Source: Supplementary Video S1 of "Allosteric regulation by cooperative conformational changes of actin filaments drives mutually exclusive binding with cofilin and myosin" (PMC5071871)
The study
The authors use purified proteins to ask how two actin-binding proteins, cofilin and the myosin II motor domain (S1), bind along actin filaments and whether the binding of one affects the other. They use fluorescence microscopy, high-speed atomic force microscopy (AFM) and cosedimentation.

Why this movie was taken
It is the control, without S1, for a companion movie with S1. There are no cells. Actin filaments (probably rabbit skeletal muscle actin; the available text does not say for this movie) are imaged by high-speed AFM in buffer with 0.1 mM ATP, then 0.3 µM fluorescein-labelled chicken cofilin 2 is added at time zero. The image is surface topography, not fluorescence: in the usual AFM colour scale, brighter orange is higher and black is the background. Single panel, with text cards; the first frame is a card. The printed clock appears to be min:s and reads 04:29 in the last frame. Imaging was 2 frames per second, playback 5; the number of frames suggests the film is not continuous. White arrowheads were added by the authors. Scale not known.

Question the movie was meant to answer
Does the appearance of the actin filaments change after cofilin is added without S1, and if so, when, where and how?

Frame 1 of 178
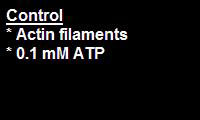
The system is a purified one: actin filaments with no cells and, in this control, no myosin head. Each filament is a two-stranded helix of actin subunits whose strands cross about every 36 nm, so an AFM tip tracing it should meet a regular series of height peaks. Once polymerised actin has hydrolysed its ATP and released phosphate, most subunits hold ADP, the form cofilin prefers; the free 0.1 mM ATP probably serves mainly to match the companion movie, where S1 would use it.

In other studies, cofilin wedges between neighbouring subunits along a strand and binds cooperatively, because one bound molecule favours binding next to it. The resulting clusters stand taller and are overtwisted, with crossovers shortened to roughly 27 nm, and filaments tend to sever near the boundaries between bare and decorated stretches. In cells, this helps turn over old actin networks.

The experiment asks whether 0.3 µM cofilin alone changes the filaments' height or helical repeat, where such changes start and how they spread, giving a baseline for judging S1's influence. The system is now defined as actin plus ATP before cofilin, but only the title card is shown, so the filaments' actual starting state cannot yet be judged.

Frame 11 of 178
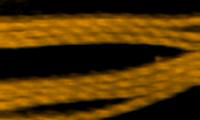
The actin filaments now show what is probably their bare starting state: they lie side by side in two flat bands that converge at one end, and a thin strand peels away from the lower band and rejoins it. No crosslinking protein is listed, so the filaments are probably packed by their attraction to the substrate, which would hold negatively charged actin if it is a positively charged lipid layer, as is common in such AFM work.

Along each filament, short raised segments alternate with lower ones, as expected where the two strands of the helix cross over. These peaks have fairly even heights, and no stretch stands clearly above its neighbours, so there is no sign of a cofilin cluster. With no clock shown yet, this frame probably precedes cofilin addition. Close packing may limit both twisting and cofilin's access to the filament sides, so the exposed edges and the separate strand offer useful comparisons.

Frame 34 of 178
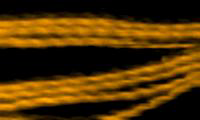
The actin filaments still look bare, but they are not locked together: neighbours part and close up again while staying on the surface. In the lower band, narrow gaps open between different pairs of filaments and then shut. The widest so far, near where the bands converge, has only just appeared, so it may not last. The outer strand has also come away from the band over more of its length. This reversible parting supports packing by weak attraction to the substrate rather than crosslinks, with thermal motion and perhaps the scanning tip nudging filaments sideways.

Each filament keeps its regular run of raised crossovers, with no obvious shortening of their spacing and no taller stretch spreading from a starting point. Peaks look higher and sharper now, but on all filaments at once, which suits a change in tip tracking or height scaling better than patchy, cooperative cofilin binding. With no clock shown, this is probably still the period before cofilin.

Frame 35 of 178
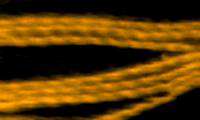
One filament in the lower band has swapped neighbours: near where the bands converge, it closes the wide gap to the filament on its inner side, leaving only small slits. The gap on its other side, toward the outer strand, now reaches further into the junction. The filament has therefore probably swung sideways between two weakly attractive partners, without breaking or leaving the surface. If the frames are consecutive scans, this took about half a second, which fits thermal motion, perhaps helped by the tip, and argues against firm crosslinks.

In the upper band, the lowest filament looked thin and smooth near the convergence and now shows its full width and crossovers. It probably shifted while being scanned, because gaining mass this fast is unlikely.

No filament has grown a taller stretch or obviously shortened its helical repeat, so there is still no sign of cofilin. Sideways rearrangement is part of the bare-filament baseline and should not later be mistaken for a cofilin effect.

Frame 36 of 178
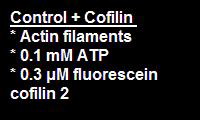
The actin filaments now pass from the bare state to exposure to cofilin: the card adds 0.3 µM fluorescein cofilin 2 while actin and 0.1 mM ATP stay the same. This supports reading the earlier sequence as the cofilin-free baseline, so its even crossovers and its sideways parting and closing belong to actin on this substrate. No filaments are shown here, so no response can be judged, and the time cut out at this point is unknown.

In other studies, an isolated cofilin binds bare actin weakly and a neighbouring cofilin stabilises it, so at submicromolar concentrations the start of a cluster is usually the slow step. A delay, then growth from a few scattered sites, would therefore be expected rather than a uniform change. The tip senses height, not fluorescein, so binding must show itself as taller stretches or a shortened helical repeat.

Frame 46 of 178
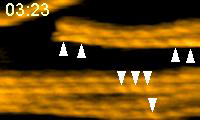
At 03:23, the actin filaments are largely intact and still packed side by side, but short cofilin clusters have already formed along a few of them. The movie's legend uses white arrowheads for cofilin clusters, and the helix supports this. Three marked crossovers on the lower band lie about 30% closer together than crossovers in the cofilin-free scans, and the pair farther along the upper band about 20% closer, while unmarked actin between the marks keeps nearly its bare repeat. In other high-speed AFM work, cofilin shortened this repeat by 27%, from 36.8 to 26.9 nm, and raised the filament by about 2 nm [PMC4337605]. The marked peaks of the upper band also stand modestly taller than the actin between them.

The pair near that band's free end keeps almost normal spacing, and a lone mark on the lower band gives no spacing, so those clusters are the least certain.

Several filaments in the upper band end close together. Cofilin could have severed them, but no break was seen, and this may not be the region imaged before. The minutes cut out hide when the clusters began.

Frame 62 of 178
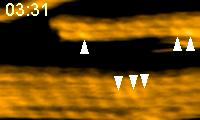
An extra actin filament lands along the exposed edge of the upper band within one scan at 03:27, widening the band by about one filament. It never settles: its outline frays and gaps open beside it, and by 03:29 most of its length has gone, returning the band to its former width. A short remnant with a frayed tip stays near the farther pair of arrowheads. The filament probably came from solution or from a neighbouring part of the surface and swung on weak contacts. Its outer length may have swung or lifted out of the tip's reach, or a piece may have been severed, but no break is visible and the loss needs no cofilin.

On the filament just inside this remnant, the actin beside the farther pair stays taller than unmarked actin along the same edge in nearly every scan, as a small, stable cofilin cluster would. The three marked crossovers in the lower band keep their close spacing for eight seconds, so that cluster is also stable but not yet spreading. The lone mark on the lower band is dropped after 03:30 and one near the free end after 03:27, so those patches may be smaller or transient.

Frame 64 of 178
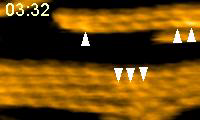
The actin filament that landed beside the upper band now keeps only a short stretch there, with a steady end. Over about a second, its frayed wisps beside the farther pair of arrowheads become a fuller, blunt tip at nearly the same place along the band. The fraying was therefore probably the loose end swinging while it was scanned, not subunits peeling away. Cofilin may have severed the missing length, but the filament arrived loose, so sliding or lifting away explains its loss equally well.

On the filament just inside that stub, the actin beside the pair stays taller in each scan, with crossovers about 30% closer than bare ones, which fits a stable small cofilin cluster. In the lower band, the two marked gaps change from clearly unequal to nearly equal while their total length barely alters. Single gaps vary between scans partly because the highest subunit need not sit exactly at the crossover [PMC4337605], so the average of the three marks is the safer measure. It stays about a third below the bare repeat, as expected of a cofilin cluster. Neither cluster has added a crossover.

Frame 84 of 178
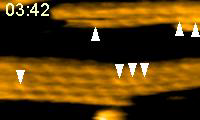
Actin filaments on the exposed sides of the bands are losing pieces while the packed interior holds. Between 03:32 and 03:34, the lower band loses its outer filament beyond the convergence, leaving a tip that stays nearly put through 03:42. At 03:40-03:41 a short filament bridges the gap beside that tip and is gone by 03:42, as expected of a loose fragment touching down briefly. A tall mass beside the tip persists, perhaps a collapsed strand or aggregate. The stub on the upper band also shortens by about one crossover near 03:38.

Abrupt losses with stable ends suit severing, and the cofilin-free scans showed only sideways parting, but no cofilin cluster is visible at either break, so the tip could have pulled weakly held pieces off.

The cofilin clusters persist. The three marked crossovers in the lower band stay about a third closer than bare ones, without spreading. Beside the far upper pair the extra height lapses for about a second at 03:35-03:36, as the edge filaments shift, then returns and lasts to 03:42, so movement or uneven tracking explains the lapse better than cofilin leaving. A lone mark on the lower band, brief at 03:35 and steady from 03:39, suggests a further small cluster.

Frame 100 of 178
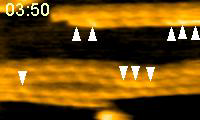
The cofilin cluster at the far part of the upper band's exposed edge extends by about one crossover. The actin there has stayed tall through most scans since 03:23, and by 03:50 a third tall peak joins it on the side facing the free end, with all three crossovers about a third closer than bare ones. Greater height, shortened repeat and growth therefore coincide. Nearer the free end, a second mark appears at 03:48 beside the one that has stood tall for many scans. Its spacing is only slightly below the bare repeat, so this is probably a cluster just beginning. The lower trio loosens slightly but remains about 30% closer than bare actin, so that cluster holds its size.

Meanwhile the edge stub leaves the upper band; by 03:44 a filament end lies across the gap, and it joins the lower band by 03:46. It probably swung over whole, so not every disappearance from a band means severing. The lower band's outer end recedes by over one crossover by 03:46, then steadies, through subunit loss, small breaks or sliding.

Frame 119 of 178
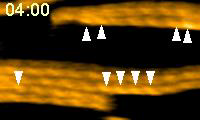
The cofilin cluster in the lower band grows by one crossover at about 03:54-03:55. The crossover next to it, on the side toward the upper band's free end, had been as low as bare actin; it now rises to the height of the marked peaks, and its gap to them shortens toward cluster spacing. The authors add a fourth mark there. The four crossovers average about a quarter closer than bare ones, while the next crossovers beyond the far end stay low. This is what cooperative binding at a cluster edge should look like.

The lower band also loses the outer filament that continued past the convergence. Its end comes into view at 03:54, retreats one to two crossovers by 03:57 while parting from its neighbour, loses about four more by 03:58, then holds. The growing cluster's filament is thereby exposed, but it had already gained its fourth crossover. Steps this large suit detachment of pieces more than subunit loss; no cluster marks these breaks, and sliding or tip damage remains possible.

The upper pair near the free end tightens from near-bare to about a third closer by 03:54, then eases to about a fifth closer, so a small cluster has probably matured there. The far upper cluster stays tall; its outermost mark lay at the field edge before being dropped.

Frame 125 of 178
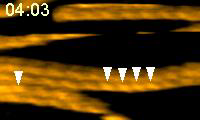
A long actin filament carrying the longest cofilin cluster so far settles along the exposed edge of the upper band, then comes away again within about two seconds. It appears as streaks partway through a scan at 04:00, so it was moving, and by 04:01 lies past the free end toward the lower band. Six crossovers are marked along it. They average about 27% closer than bare crossovers and stand taller than the actin on either side, most of all at the outermost two. That matches cofilin-decorated actin in both height and twist over roughly 130 nm if the bare repeat is about 37 nm.

A cluster this long need not have formed in these seconds. The old edge filament may have slid outward, bringing its far cluster into view, or been replaced by another filament; the far upper marks vanish with this rearrangement, so their cluster cannot be followed separately. At 04:03 the long filament bows into the gap, caught only in pieces while moving, leaving a narrower upper band.

In the lower band, the outer filaments part from the marked stretch over about two crossovers, probably by swinging sideways. The four marked crossovers there keep their close spacing, so that cluster is stable.

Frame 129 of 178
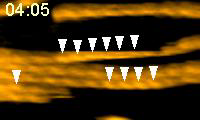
The long actin filament, with its cofilin cluster, completes a swing across the gap and settles on the lower band's exposed edge by 04:04. It was moving in the previous scan, which caught it as separate strips, and it still angles back toward the upper band farther along. At 04:05 the free portion is thinner and cut off straight along a scan line, so it is probably still loose.

Its six marked crossovers remain taller than the actin on either side and average about a quarter closer than bare crossovers, as they did on the upper band. The cluster therefore travelled with its filament. Height steps up at the first mark, and just outside it the repeat is again at least as long as in bare actin, so the edge of the decorated stretch is sharp there. The four marked crossovers of the lower band are equally close, as expected of a second, shorter cluster on another filament.

The lower band's outer filaments lose several crossovers within one scan at 04:04, leaving staggered ends, while the tall mass beside them shifts outward. Severing fits, but the departing mass could have pulled them away, and neither marked cluster lies at those ends.

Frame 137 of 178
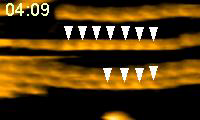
The cofilin cluster on the long actin filament probably grows from six to seven crossovers. The seventh is marked at 04:05, on the side where the filament angles toward the upper band, and from 04:06 the actin there stands as tall as the rest of the cluster. The filament was bent and moving at that place, so an earlier peak could have been missed. All seven average about a quarter closer than bare crossovers. The next crossover beyond the new mark is low but still closer than normal, whereas beyond the opposite end the repeat is normal or longer. In other work this asymmetry marks the pointed-end side, toward which clusters grew [PMC4337605], so growth here may be following a twist already passed into bare actin.

The filament settles against the lower band at full width from 04:06 to 04:07, so its thinning at 04:05 was motion and not lost actin. At 04:08 the scan catches it as split strips, and by 04:09 it lies alone in the gap, confirming weak, reversible attachment. Its cluster is unchanged by the move.

The lower cluster keeps its four close crossovers. Uneven outer filaments there shorten by one to two crossovers; small pieces leaving or sliding would fit, but no cluster marks those ends.

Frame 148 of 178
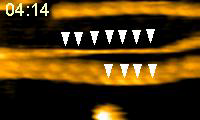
The lower actin band loses its outermost remnants, while the long filament with its cofilin cluster keeps swinging between the gap and the band. The outer ends retreat by about three crossovers from 04:09, fastest between 04:10 and 04:11, and are out of view by late 04:12. Steps this large still suit detachment or sliding better than subunit loss; faint streaks there at 04:14 suggest a loose end moving nearby. Severing by cofilin remains possible but is not seen.

The long filament touches the band at 04:10, parts, and returns at full width at 04:12. It then thins to strips in some scans through 04:14, again motion during scanning rather than lost actin. Whenever it is resolved, its seven crossovers stay about a quarter closer than bare ones and taller than the actin beyond them, so the cluster survives repeated swinging, but it adds no further crossover in these five seconds.

The lower cluster also keeps four close, tall crossovers, while unmarked actin on either side of it stays low. With the outer filaments gone, its filament now forms the band's exposed edge.

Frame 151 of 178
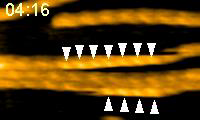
The long actin filament keeps swinging on its weak contacts, and by 04:16 its helix can be read clearly again. It regains full width at 04:15, splits into two strips in the next scan as it moves, then lies whole against the lower band, still diverging toward the upper one.

In both full-width scans its seven marked crossovers stand taller than the actin beyond them and lie about a quarter closer than bare crossovers. Height and twist agree, so the cofilin cluster remains bound through these movements; loose attachment cannot explain a shortened helix.

The lower marks now point at the outermost filament from its exposed side. Its four crossovers are tall and about a fifth to a quarter closer than bare ones, with low, more widely spaced crossovers on both sides, so this is the same short cluster seen from the edge. Just beyond the marks this filament thins and parts from the band, so a bend or loose stretch lies there; no severing is visible.

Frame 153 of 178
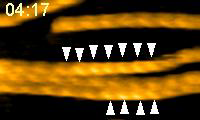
The long actin filament now lies flush against the lower band over two or three more crossovers, closing most of the gap along its marked stretch. It looks thin toward its far part in the intervening scan at 04:16 and regains full width at 04:17, so it was again swinging rather than losing actin.

Its crossovers are now well resolved. The seven marked ones remain taller than the actin beyond them although more of the filament rests against the band, so their height does not come from loose attachment. They stay about a quarter closer than bare crossovers, so the cofilin cluster is fully twisted in its centre, but it gains no new crossover.

On the lower band's outer filament, the slit just beyond the marks closes, suggesting a bent or loose stretch more than a fixed end. Its four peaks are tall and similarly close, while crossovers outside them remain low and wider apart. The two filaments therefore carry separate cofilin clusters beside bare actin, which gives each its own reference.

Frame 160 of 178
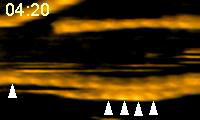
The long actin filament comes loose along nearly all of its visible length in one scan. It lies whole against the lower band until 04:18, is pared to thin strips by 04:19, regains full width and its tall crossovers at 04:20, and in the next scan leaves only streaks scattered through the gap. Streaks also replace its far part, which had angled toward the upper band, so its remaining contacts have slipped or the filament has broken. Until 04:18 its resolved crossovers stay as close and as tall as before, so the cofilin cluster was intact shortly before it came loose. Cofilin severing could have released it, but no break is visible in this blurred scan.

The lower band's outer filament parts from its neighbour toward the upper band's free end and looks thin there, probably moving as it was scanned. Its four marked crossovers remain tall and about a fifth to a quarter closer than bare ones, and the next crossover toward the slit is still low and normally spaced, so this cluster persists without growing. The new lone mark beside the slit may be another small cluster but gives no spacing.

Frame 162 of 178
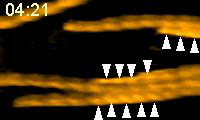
The long actin filament has probably been severed inside its cofilin cluster. At 04:21 a piece on the lower band ends bluntly one crossover past three tall, close crossovers. Its pattern of low and tall crossovers matches one half of the former filament moved lengthwise by about 95 nm. In the next scan a tall filament end lies on the same edge with four close crossovers and then lower, wider ones, much like the other half, little moved. Three and four together make the seven of the old cluster. The cut itself fell in the blurred scan, so chance resemblance is not excluded. In other work severing was often near cluster boundaries, but not always [PMC4337605].

The first piece has left the edge by that second scan. A further tall end with three close crossovers has landed on the upper band; its origin is unclear, though it too is a decorated end.

On the lower outer filament the cofilin cluster grows from four to five crossovers. The neighbouring crossover, on the side toward its own free end, closes from nearly bare spacing to cluster spacing and begins to rise, and it is now marked. That end itself lies well outside the cluster.

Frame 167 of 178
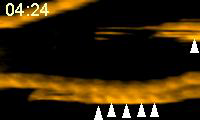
The actin filaments keep shedding pieces and coming loose, now from both bands. On the lower band the cofilin-decorated edge piece moves its end by about 90 nm in one scan by 04:22 but still shows three tall, close crossovers beside it. It therefore probably slid lengthwise and was not trimmed, since trimming would have left only its wider, lower part. It then shows only as a thin streak and is gone by 04:23. A severed piece with one free end and weak contacts would leave in this way.

The upper band's free end recedes by over one crossover by 04:23, swings away from the gap, then breaks into strips as it moves. This filament bears no marks and had kept its bare repeat, so movement alone can carry actin off. The recently landed piece parts from it along a slit but still stands tall, with its close spacing largely kept.

The lower outer filament loses about one crossover from its end in nearly three seconds, roughly five subunits per second, slow enough for subunit loss, though sliding or small breaks also fit. Its cofilin cluster is unaffected: the fifth crossover stays tall and close, and all five average about 27% closer than bare ones.

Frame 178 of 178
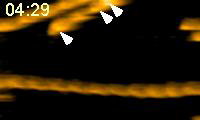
The lower band loses its outer filament, cofilin cluster and all, leaving what looks like a single actin filament. The outer filament's end retreats by about one and a half crossovers by 04:25 as it parts from its neighbour, with all five marked crossovers still close together. It is only streaks farther out at 04:26 and gone by 04:27, so it probably detached while moving, without a visible cut at the cluster. That jump favours loosening or sliding over subunit loss as the cause of its receding end.

The filament that remains is unmarked, and its crossovers keep the same repeat as actin before cofilin, so it carries no visible cluster and the shortening elsewhere was not shared by all filaments.

Another blunt filament end settles beside the oblique actin across the gap from 04:26. Streaks appeared there as the lower filament was leaving, so it is probably a different piece. By 04:28 it is marked near its tip and at two crossovers farther along, which are tall and about a third closer than bare ones, so this end is probably also decorated.

Over the whole record, cofilin forms short, tall, overtwisted clusters that add a crossover now and then, and filaments are shed. Severing is likely for the long filament, but detachment by motion or the tip explains other losses.

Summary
Purified actin filaments lie side by side, probably held by weak attraction to the substrate. Before cofilin (frames 11–35) they parted and closed reversibly without visible loss, and their crossovers had one regular repeat.

After cofilin, the record resumes at 03:23 and runs without a gap to 04:29. Short cofilin clusters, marked by the authors, are already present: tall stretches whose crossovers are about 20–35% closer than bare ones, beside unmarked actin that keeps the bare repeat. A cluster in the lower band persists for over a minute and grows from three crossovers to four (03:55) and five (04:21). Upper-band clusters gain a crossover by 03:50. A long filament carrying six, then probably seven, close crossovers arrives at 04:00, swings between the bands and probably breaks inside its cluster at 04:20–04:21. Outer filaments recede throughout; an extra filament also lands and leaves at 03:27–03:29. By 04:29 apparently one bare filament remains in the lower band.

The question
Yes: after cofilin the filaments become taller and more tightly twisted in discrete patches. If bare crossovers lie 36.8 nm apart, those in the two long-followed clusters lie about 27 nm apart, matching cofilin-decorated actin (26.9 nm) in other work [PMC4337605]. The change is local: filaments without marks, including the last one in the lower band, keep the bare repeat. Clusters add crossovers at their edges (frames 100, 119, 162, probably 137). Onset is unknown because the minutes before 03:23 are cut and the region may differ. Filaments are also shed (frames 84, 119, 148, 167, 178), mostly without a visible cut. In the companion movie with 1 µM S1 and the same cofilin, filaments largely stay in place to 05:16 and typically one cluster is marked, from about 04:15, against five to twelve marks through most of this record. That argues against scanning alone stripping actin, though the field differs and S1 itself may hold filaments.

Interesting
1. The long filament probably severed within its cluster: one piece ended in three close crossovers and another in four, adding to the former seven. Confidence is moderate, because the cut fell in a blurred scan and the second match is weaker. Faster scanning of isolated decorated filaments would show whether breaks fall inside clusters or at boundaries.

2. Growth was stepwise and, on the lower filament, always toward the same side, about one crossover every half minute. The long filament's cluster had shortened bare actin beyond its growing edge and normal or longer spacing beyond the other, as reported for the pointed-end side [PMC4337605]. Polarity is not shown here; brief S1 binding could reveal it. Confidence in the growth is good, in its polarity low.

3. Exposed filaments were lost while inner ones persisted longer, yet one cluster began inside the packed lower band. Fascin bundling slows cluster initiation in other work [PMC10949937], but no crosslinker is listed here, so packing may simply hold filaments against the tip. Comparing single and packed filaments at several tip forces, with and without cofilin, would separate these.

